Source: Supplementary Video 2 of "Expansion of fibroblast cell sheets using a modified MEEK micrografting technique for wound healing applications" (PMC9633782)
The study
The authors grow sheets of primary human dermal fibroblasts, place them without glue on pleated polyamide MEEK gauze, cut them into small square islands and unfold the gauze to expansion ratios of 1:3, 1:6 or 1:9. Sheets on uncut nylon dressing are the control.

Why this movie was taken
It belongs to the cell-migration tests. Nuclei of living fibroblasts were stained with NucBlue (bright spots in a greyscale image); the gauze was placed in a culture dish with the cells facing down and filmed with a 10X objective. It is a single panel, one frame every 10 min, 433 frames, with a printed clock running from 0 to 72 h and a small 10 µm scale mark at lower right. The file carries no condition label: from file order it is probably MEEK gauze, perhaps at 1:3, but the ratio, and even gauze versus nylon dressing, is not certain. The support is a fibre fabric; no structure is labelled in the frames.

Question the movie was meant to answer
Do the fibroblasts on this material change position over 72 h, and if so when, where and in what manner?

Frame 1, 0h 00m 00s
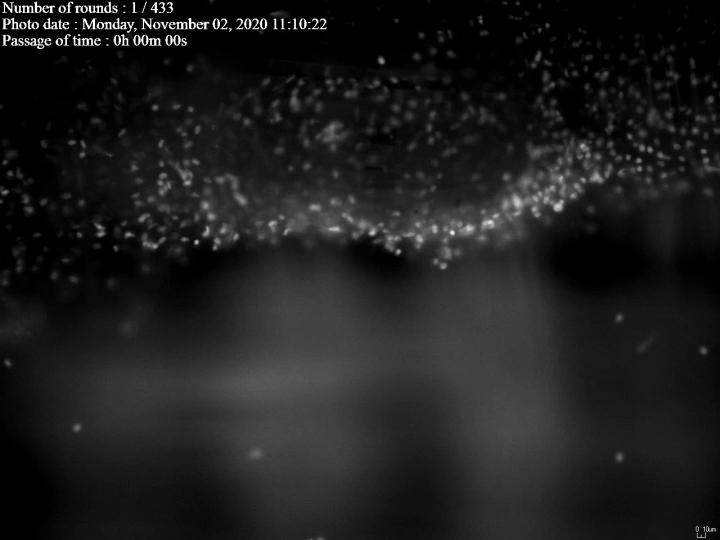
The system is a sheet of living human dermal fibroblasts, bound together by the collagen- and fibronectin-rich matrix that such cells are known to deposit in culture. NucBlue binds DNA, so each spot is a nucleus standing in for one cell; cell bodies, actin and matrix are unseen. At a free edge, fibroblasts normally polarise, extend lamellipodia, grip the substrate through integrins and pull themselves forward by actomyosin contraction, mostly as loosely coupled individuals rather than as a tight epithelial front. The same contractility also lets a detached sheet shrink or curl. The experiment asks whether cells leave the sheet for the fabric or dish over 72 h, as a graft must if its islands are to close the gaps between them.

At time zero the sheet has a clear margin: hundreds of nuclei lie on one side, and the other side is nearly empty, with only out-of-focus glow, probably from the fabric, and a few isolated nuclei. Those cells were probably shed during handling, since no migration has yet been filmed. Nuclei crowd and overlap along the margin, some sharp and others blurred, so the sheet is probably folded or thickened there, perhaps by recoil after detachment or cutting. This arrangement is the baseline; one frame cannot show movement.

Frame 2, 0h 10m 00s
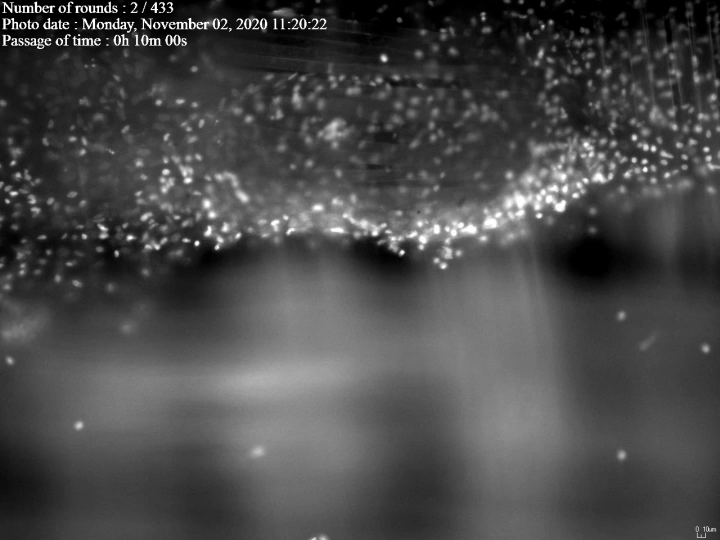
The fibroblast sheet settles rather than migrates in the first 10 minutes. The fabric and the isolated nuclei beyond the margin shift together by about 4 µm in the same direction, so this is the whole specimen moving under the microscope, not cells crawling. Measured against the fabric, it is the sheet's margin that gives way: nuclei on the looser flank move outward in step by about 6 µm, and those at the centre and in the protruding cluster by about 2 to 3 µm. Neighbours moving together this soon after transfer suggest passive relaxation, a matrix-bound edge flattening onto its support, although a change in actomyosin tension could contribute.

More nuclei stand out within the sheet, but they are not arrivals. Isolated nuclei gain roughly 40% over their surroundings while the cell-free glow about doubles, so exposure, display and dye binding to cells or fabric may all contribute. No cell is seen leaving the sheet, and adhesions, which this stain cannot show, may still be re-forming.

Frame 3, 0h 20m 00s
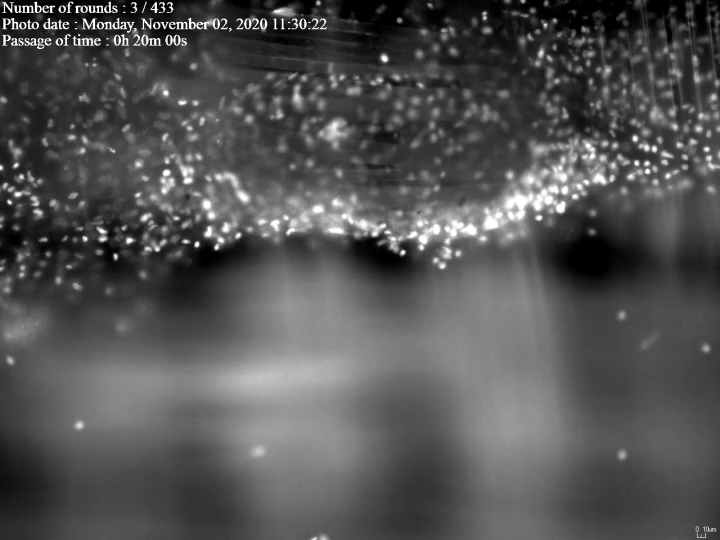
The fibroblast sheet is making small local adjustments but not migrating outward. Its central margin and the protruding cluster keep essentially the same form. On the less crowded flank, some nuclei near the edge shift by only a few micrometres, outward or sideways, and several nuclei deeper in the sheet become sharper or brighter. Because the centre hardly moves, this is not a shift of the whole field; that flank is probably relaxing or settling on its support as the matrix flexes and actomyosin tension redistributes. Cell crawling cannot be excluded at this distance.

One bright nucleus in the deeper region seems to have jumped 10 to 15 micrometres from a similar one, fast for a crawling fibroblast, so it may have been carried, or a different nucleus may have come into focus.

The isolated nuclei now almost hold position, which supports the earlier shared shift being brief mechanical settling. No new cell is seen leaving the sheet.

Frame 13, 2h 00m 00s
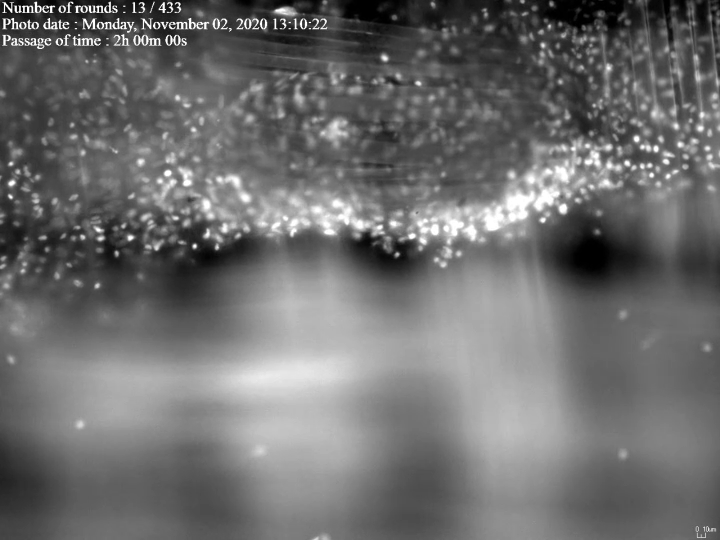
The fibroblast sheet remains in a lag phase: after two hours its front has not advanced. The protruding cluster and the thick central margin are almost unchanged, and no cell can be followed into the gap. Nuclei in the looser flank shift slightly and change in sharpness, which fits local rearrangement or continued settling, though cell by cell the two cannot be separated.

The isolated cells are more telling. Over 100 minutes they move only a micrometre or two, all in the same direction, so this is slight shared drift. Spread fibroblasts on a permissive surface commonly crawl some 10 to 30 µm per hour, so these cells are probably unspread, weakly attached or damaged. Sheet cells may likewise still be rebuilding integrin adhesions and polarity, while neighbours and matrix hold them back.

Nuclei lose contrast as the cell-free glow strengthens; bleaching, slight defocus or dye binding to the fabric could explain this, so it does not by itself indicate cell loss.

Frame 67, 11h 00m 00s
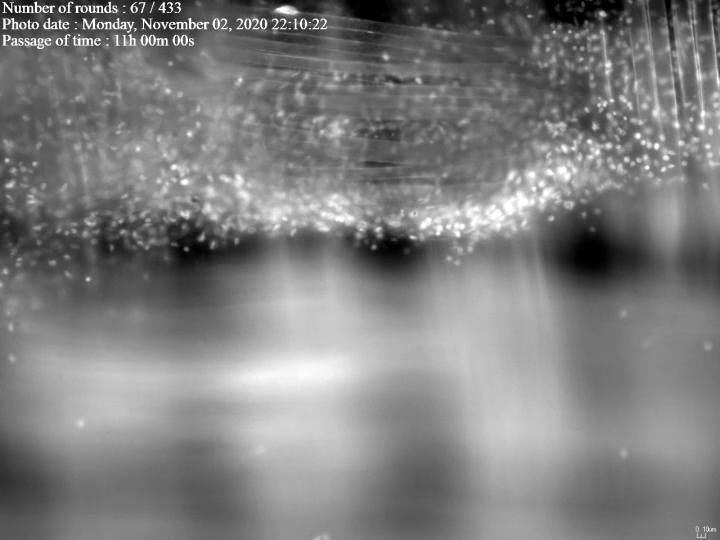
The fibroblast sheet now deforms along its margin and cells trade places within it, but the front makes no clear net advance in these nine hours. Between 2 and 6 h nuclei across the looser flank slide together by about 6 µm along the margin, away from the centre, while the fabric's dark slits and the isolated cells stay fixed. The small protruding cluster slides the opposite way, roughly 15 µm, mostly by 5 h. Such coordinated shearing points to actomyosin tension redistributing through shared matrix, or passive relaxation of the thick edge, more than to individual crawling. A bright outlying nucleus beyond the flank goes mostly sideways with its neighbours and ends slightly closer to the sheet, so none of this is outward escape. Other nuclei change neighbours, so some cells probably also crawl over one another or over matrix.

The isolated cells move only about a micrometre, together with the fabric. They are therefore less likely to be weakly attached, as I suggested earlier, than stuck down but non-motile, perhaps damaged. Nuclei in the sheet continue to blur and dim against haze, while fibres become more distinct, which could reflect dye redistribution or cells leaving focus, so neither cell death nor thinning can be inferred.

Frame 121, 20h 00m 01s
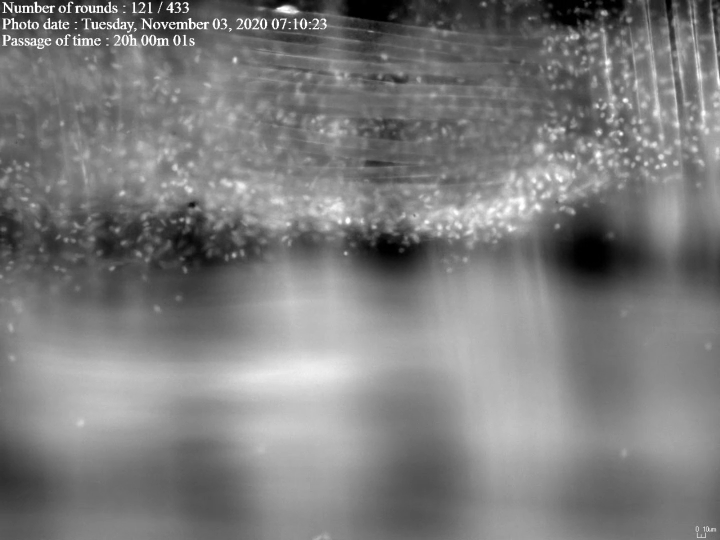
The fibroblasts now begin to leave the crowded margin, on the looser flank only. Over these nine hours nuclei spread into the dark strip bordering that flank, carrying its edge roughly 20 to 30 µm outward, most clearly after about 15 h. By 20 h two nuclei lie some 50 µm beyond it, but these are probably not leaders that have just broken out. Blurred nuclei have lain off this flank since the start, and just after 11 h a bright nucleus comes into focus there, already about 70 µm out, and wanders along the flank.

Nuclei change neighbours and become less crowded, while the bright outlier noted earlier drifts back toward the sheet. Such mixed headings suggest individual crawling rather than a front moving as one, probably after adhesions and polarity have re-formed. A dark spot behind the spreading cells grows more conspicuous. It falls in a row of similar dark spots about 250 µm apart along the margin, which fits an opening in the weave being uncovered better than a tear in the sheet.

The thick central margin barely advances, so crowding, matrix or poor contact with a surface may restrain it. The distant isolated nuclei still hold position, which rules out field drift and fits non-motile cells.

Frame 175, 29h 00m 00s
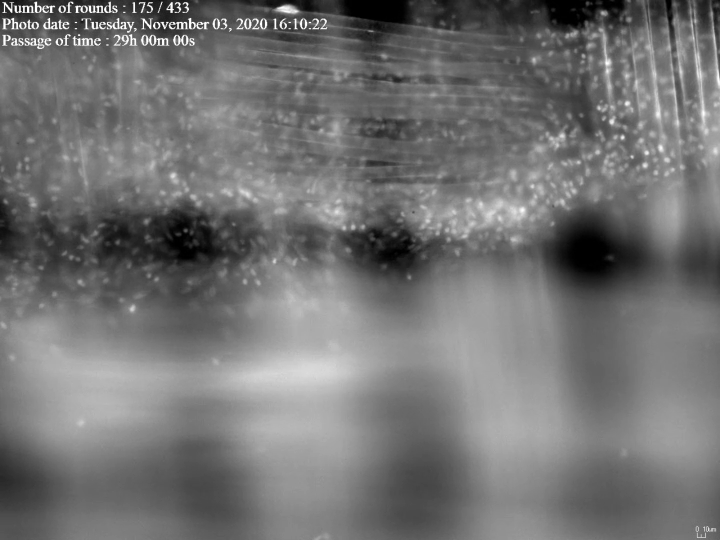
The fibroblasts are now in sustained outward migration along the looser flank. Its front advances roughly 50 to 60 µm in nine hours, more than twice the previous interval's gain, and outgrowth spreads toward the centre by about 27 h. The bright nucleus that already lay beyond the flank runs ahead for about 100 µm, or 11 µm per hour, well within the crawling range of dermal fibroblasts, so at least one such outlying cell is fully motile. Near the centre a faint nucleus is already some 120 µm out by 29 h. Nuclei behind these leaders are scattered, variously oriented and often blurred, which suggests separate cells exploring surfaces at different depths, not a cohesive front.

The adjoining margin loses crowding as cells spread forward, so it is probably feeding the outgrowth. Nuclei lie across the dark weave opening behind the front, so cells or their matrix probably bridge it. Division could add cells, but none is resolved.

Just beyond the centre, the thicker margin loosens yet mostly holds its line, so restraint remains local. At least two distant isolated nuclei stay fixed, excluding field drift.

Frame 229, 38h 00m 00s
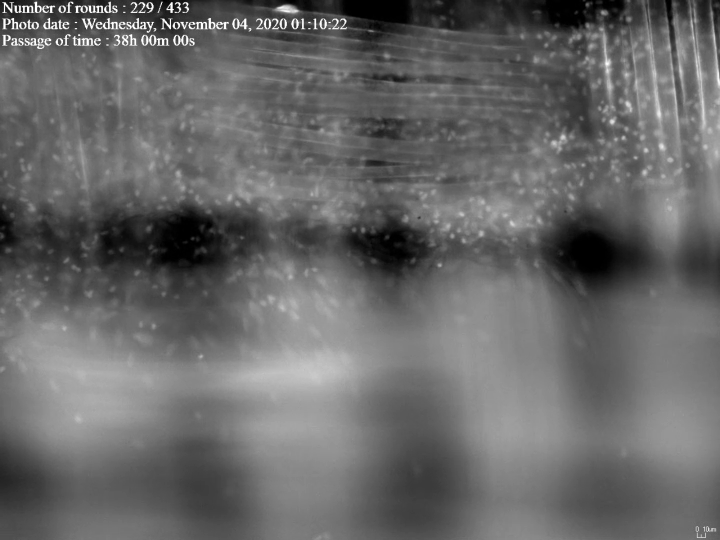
The fibroblasts are now dispersing outward along much of the margin, and the restraint on the thicker part beyond the centre is giving way. On the looser flank the main body of nuclei gains roughly another 50 µm. A few faint pioneers go much farther: two can be followed deep into the gap, one advancing about 180 µm in nine hours, near 20 µm per hour, and both lie some 280 to 300 µm beyond the original margin by 38 h. With few neighbours to hold them, they probably show what these cells can do once free. A loose group nearer the centre also pushes out, its nuclei elongated and often pointing outward, as expected of polarised crawling cells.

The thick margin loses its dense packing. From about 31 h a faint nucleus travels along a fibre beside its far end at about 12 µm per hour, others follow, and they reach some 120 µm out by 38 h among fine strands, so contact guidance is plausible.

Outward movement is not universal: one bright leading nucleus near the centre slides about 40 µm sideways along the margin. One distant isolated cell, fixed for 33 h, is displaced about 15 µm toward the sheet as a migrating cell passes it, then largely returns, as if briefly tugged. Others do not move, so field drift cannot explain the spread.

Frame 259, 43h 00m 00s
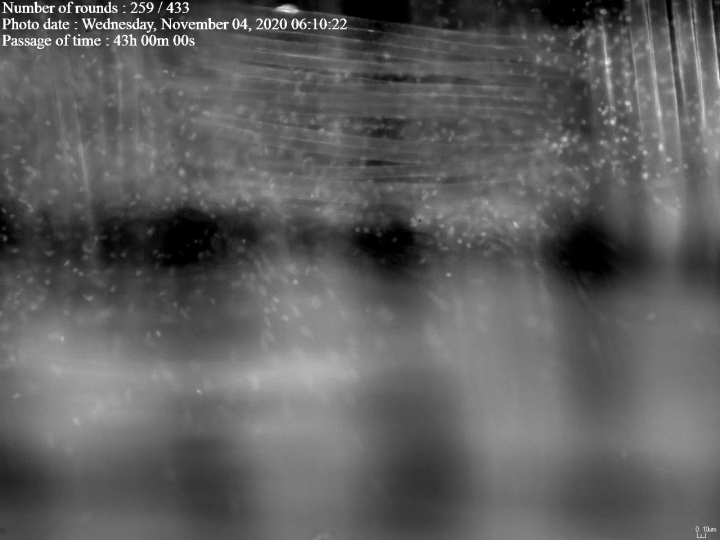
The fibroblasts keep dispersing, but at very different speeds, as expected of individually crawling cells rather than a coherent front. On the looser flank, a bright leader travels about 45 µm outward. It covers most of that by 40.5 h, at roughly 15 µm per hour, then nearly stops, suggesting the bursts and pauses typical of fibroblast crawling. The bright cell near the centre that earlier slid along the margin now edges obliquely outward by only about 15 µm.

The loose group nearer the centre spreads farther into the gap and thins out, its elongated nuclei mostly still aligned outward. From the thick margin, fine strands fan more clearly into the gap, with faint elongated nuclei among them. This strengthens the case for guidance along strands, which could be matrix pulled taut by cell traction or cell processes; this stain cannot distinguish them.

The thick margin keeps loosening, although dimming exaggerates the apparent loss of cells. One distant isolated nucleus barely moves, so field drift cannot explain the leader's run.

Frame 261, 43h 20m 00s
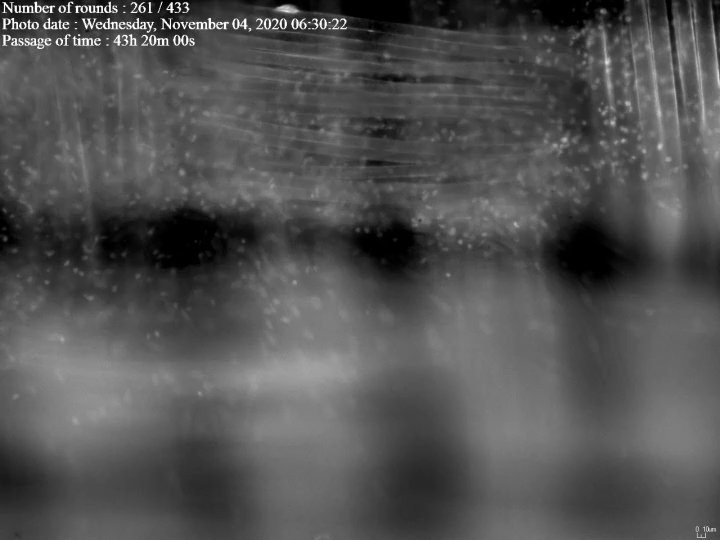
The fibroblasts make little visible progress in these 20 minutes. At the earlier speeds of 10 to 15 µm per hour, a cell would cover only 3 to 5 µm, so this does not show that outgrowth has stopped. The bright leader beyond the looser flank and the bright cell near the centre both nearly hold position. The flank leader's pause therefore continues, perhaps while it remodels adhesions or re-polarises.

Among the strands leaving the thick margin, one faint elongated nucleus seems to slide several micrometres outward, while a rounder one nearby shifts a few micrometres back toward the sheet. If real, these opposing movements fit independent crawling better than shared drift, but both nuclei are too blurred for firm tracking.

The haze dims across cell-covered and cell-free areas alike by 43 h 20 min, probably through a change in illumination or exposure, so the sharper-looking strands are not evidence of new matrix or cell processes.

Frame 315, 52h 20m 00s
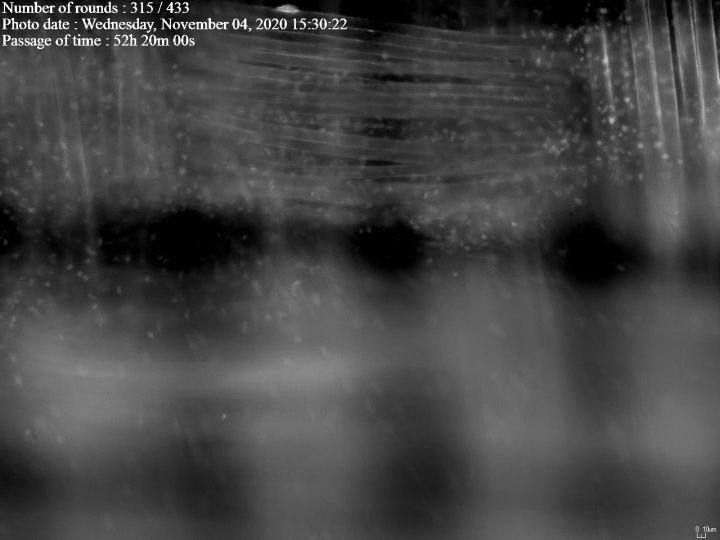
The fibroblasts keep streaming into the gap as single cells and by 52 h occupy its whole visible depth, 300 µm or more beyond the original margin. Faint elongated nuclei advance one by one at a median of about 8 µm per hour, and nearly nine in ten of those moving go outward. Their number in the gap rises until about 50 h and then levels off, so the outgrowth is dispersed but has not dwindled. Many share one oblique heading among fine strands, which supports guidance along them. In other work aligned fibres orient migrating dermal fibroblasts (PMC4361054), and fibroblasts can leave guiding membrane tracks behind them (PMC10431708); which applies here is unknown.

The flank leader ends its pause, runs some 30 µm outward by 46 h and then stalls again until about 52 h, a clear stop-and-go pattern. The bright cell near the centre slides only about 8 µm along the margin. The isolated cell that was tugged earlier now shifts about 25 µm outward while migrating nuclei pass, so it is either carried or has begun to crawl.

The fabric's slits hold position, excluding field drift. The thick margin shows fewer distinct nuclei, probably partly through emigration, but haze and nuclei dim together, so cell death cannot be inferred.

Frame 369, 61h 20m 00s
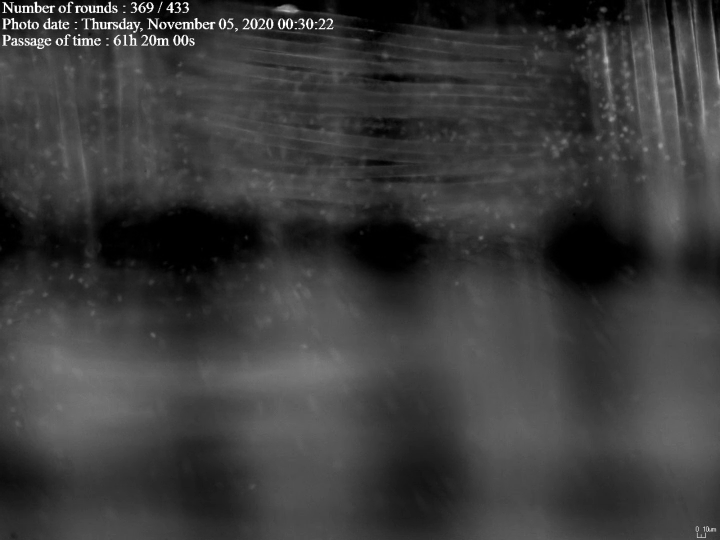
The fibroblasts are still dispersing as scattered individuals, a little more slowly: moving nuclei in the gap now gain a median of about 7 µm per hour outward, and roughly four in five still go that way. They remain spread through the whole gap, from the flank to beyond the thick margin, and their slant persists, supporting shared guidance.

The lone bright nucleus far out is the flank leader again. After its stall it travels about 70 µm by 55 h, and some 40 µm of that comes within 20 minutes near 54 h, followed by a small rebound. That burst is too fast for ordinary crawling, given about 28 µm per hour for dermal fibroblasts on a flat surface (PMC4361054). Neighbouring nuclei keep their own pace, so the specimen did not shift. It probably reflects a stretched attachment suddenly letting go, or a pull from a neighbour. The cell then creeps only about 25 µm in six hours.

The bright cell near the centre finally turns outward but gains only about 10 µm, and the nucleus ahead of the loose group only about as much. The strip behind the flank's front and the thick margin show still fewer distinct nuclei, consistent with cells leaving, but dimming prevents counting losses or separating emigration from dye loss.

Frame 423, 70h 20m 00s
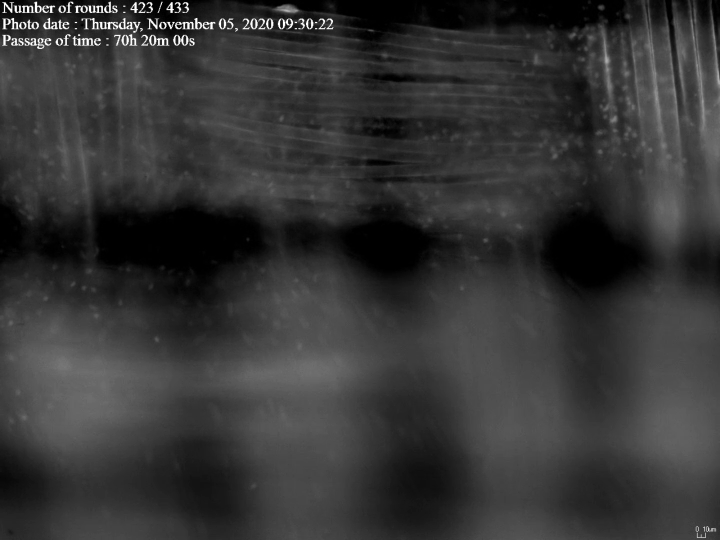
The fibroblasts in the gap are still advancing, only more slowly, while some of the brightest ones sit nearly still. Dozens of faint elongated nuclei deep in the gap keep moving: their median outward gain falls to about 5 µm per hour, and roughly seven in ten still head outward. One slanted nucleus far out covers about 44 µm between 65 and 70 h. By contrast, the lone bright nucleus moves only a few micrometres in nine hours, the nucleus ahead of the loose group about as little, and the bright cell near the centre about 10 µm. Judged by these alone, migration would seem to have stopped, but they are a poor sample of the cells at other depths.

The slowing is gradual, and more cells now turn back or sideways, so persistence is probably weakening along with speed. Dye and light stress may contribute: Hoechst, the kind of DNA dye in NucBlue, slowed proliferation of other cultured cells at tens of nanomolar (PMC11468280). Medium change or the loss of an outward bias as crowding falls could act too, and none is tested here. The loose group's elongated nuclei become fewer and fainter, partly through dimming, so neither death nor arrest can be inferred.

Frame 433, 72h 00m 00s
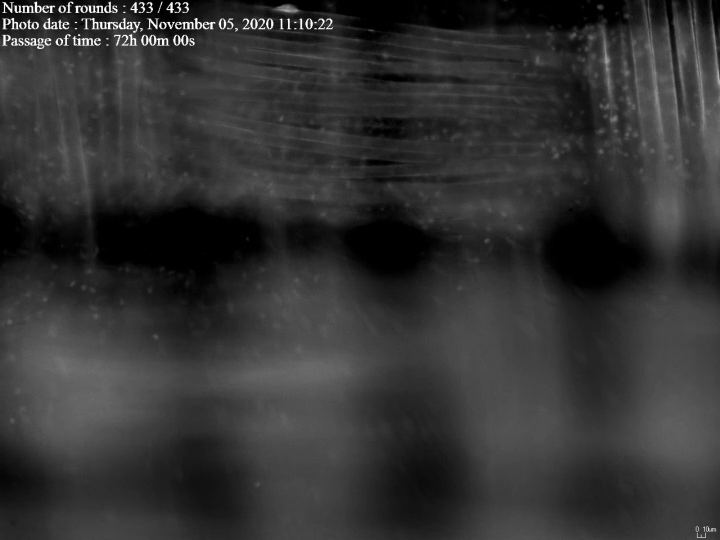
The fibroblasts are still creeping outward in the final 100 minutes, at the slowest pace since the outgrowth began. Faint nuclei in the gap gain a median of about 3 µm per hour. About a fifth of those that can be followed move more than 10 µm outward and hardly any move as far back, so the outward bias survives. One slanted nucleus far out advances about 10 µm. The lone bright nucleus shifts about 5 µm, mostly sideways, while the nucleus ahead of the loose group and the fabric's slits stay put, so these are movements of individual cells. The nuclei keep their slant, so guidance along strands remains likely.

Over 72 h these fibroblasts did change position. After a lag of roughly half a day, individuals left the margin, first on the looser flank, then crossed the gap between about 29 and 52 h, and slowed progressively without stopping. The gap holds scattered cells, not a continuous layer. Whether the slowing reflects pausing, dye or light damage, or medium conditions is untested, and with nuclei this dim, the slowest cells could be missed. The stain also cannot show whether they crawled on fabric, dish or matrix.

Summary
Fibroblasts in this sheet are held by neighbours and their deposited matrix. To leave, they must normally polarise, grip a surface through integrins and pull with actomyosin. NucBlue shows only their nuclei, so these steps are inferred. Relative to the fabric, the margin relaxed outward by 2 to 6 µm in the first 10 minutes, then the flank sheared about 6 µm along its edge by 6 h, without net advance for roughly half a day. Between 11 and 20 h, cells on the looser flank spread 20 to 30 µm outward, then 50 to 60 µm more by 29 h. From about 31 h the thicker margin also released elongated nuclei, and by 38 h a few pioneers lay about 300 µm out. By 52 h single cells, many slanted alike, were scattered through the whole visible gap. Their median outward speed fell from about 9 µm per hour before 43 h to 7 by 61 h, 5 by 69 h and 3 at the end, but they did not stop. One bright leader alternated runs and stalls. Most isolated nuclei far beyond the margin stayed fixed to the fabric's frame, so field drift cannot explain the spread; one was displaced once migrating cells reached it.

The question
Yes, fibroblasts changed position. The 0 h and 2 h frames show the lag, and intermediate frames place the first outward spread at 11 to 20 h. The 38 h frame shows pioneers deep in the gap, and 52 h 20 min and 72 h show individuals across it. Movement began on the looser flank, spread to the thicker margin, and was individual and uneven rather than a coherent front. The gap never became a continuous layer. Dimming and blur prevent full counts and complete tracks, and the late slowing is a decline rather than an arrest. The multifilament weave resembles that in the companion movie stamped MEEK 1:3, not the open mesh of coarse single strands in another, so gauze is likely. Because the 1:3 label belongs to that other movie, 1:6 is a reasonable guess here, but the ratio remains unproven. Whether cells crawled on fabric, dish or matrix cannot be settled.

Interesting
1. Nuclei in the gap share an oblique slant that differs from the main directions of the visible fabric fibres. They may follow matrix, other cells, or membrane tracks that migrating fibroblasts can leave behind (PMC10431708). The slant is fairly certain, the cause uncertain. Confocal imaging of F-actin, fibronectin, collagen and membrane, with nuclei and fabric, would test it.

2. The looser flank released cells many hours before the thick margin, which might be delayed by crowding, matrix tension or poor surface contact. The order is clear in this one sheet; the mechanism is a guess. Flat and deliberately folded edges could be compared, with myosin inhibition or mild collagenase, while imaging contact depth.

3. The gap cells slowed steadily, whereas dermal fibroblasts leaving a droplet onto fibrous surfaces speeded up over days in other work (PMC4361054). Dye or light toxicity, medium change or weak adhesion to this fabric could explain the difference. The slowing is fairly certain, although tracking favours moving nuclei; the cause is open. Unstained or fluorescent-protein controls, medium exchange and varied light dose would separate these.

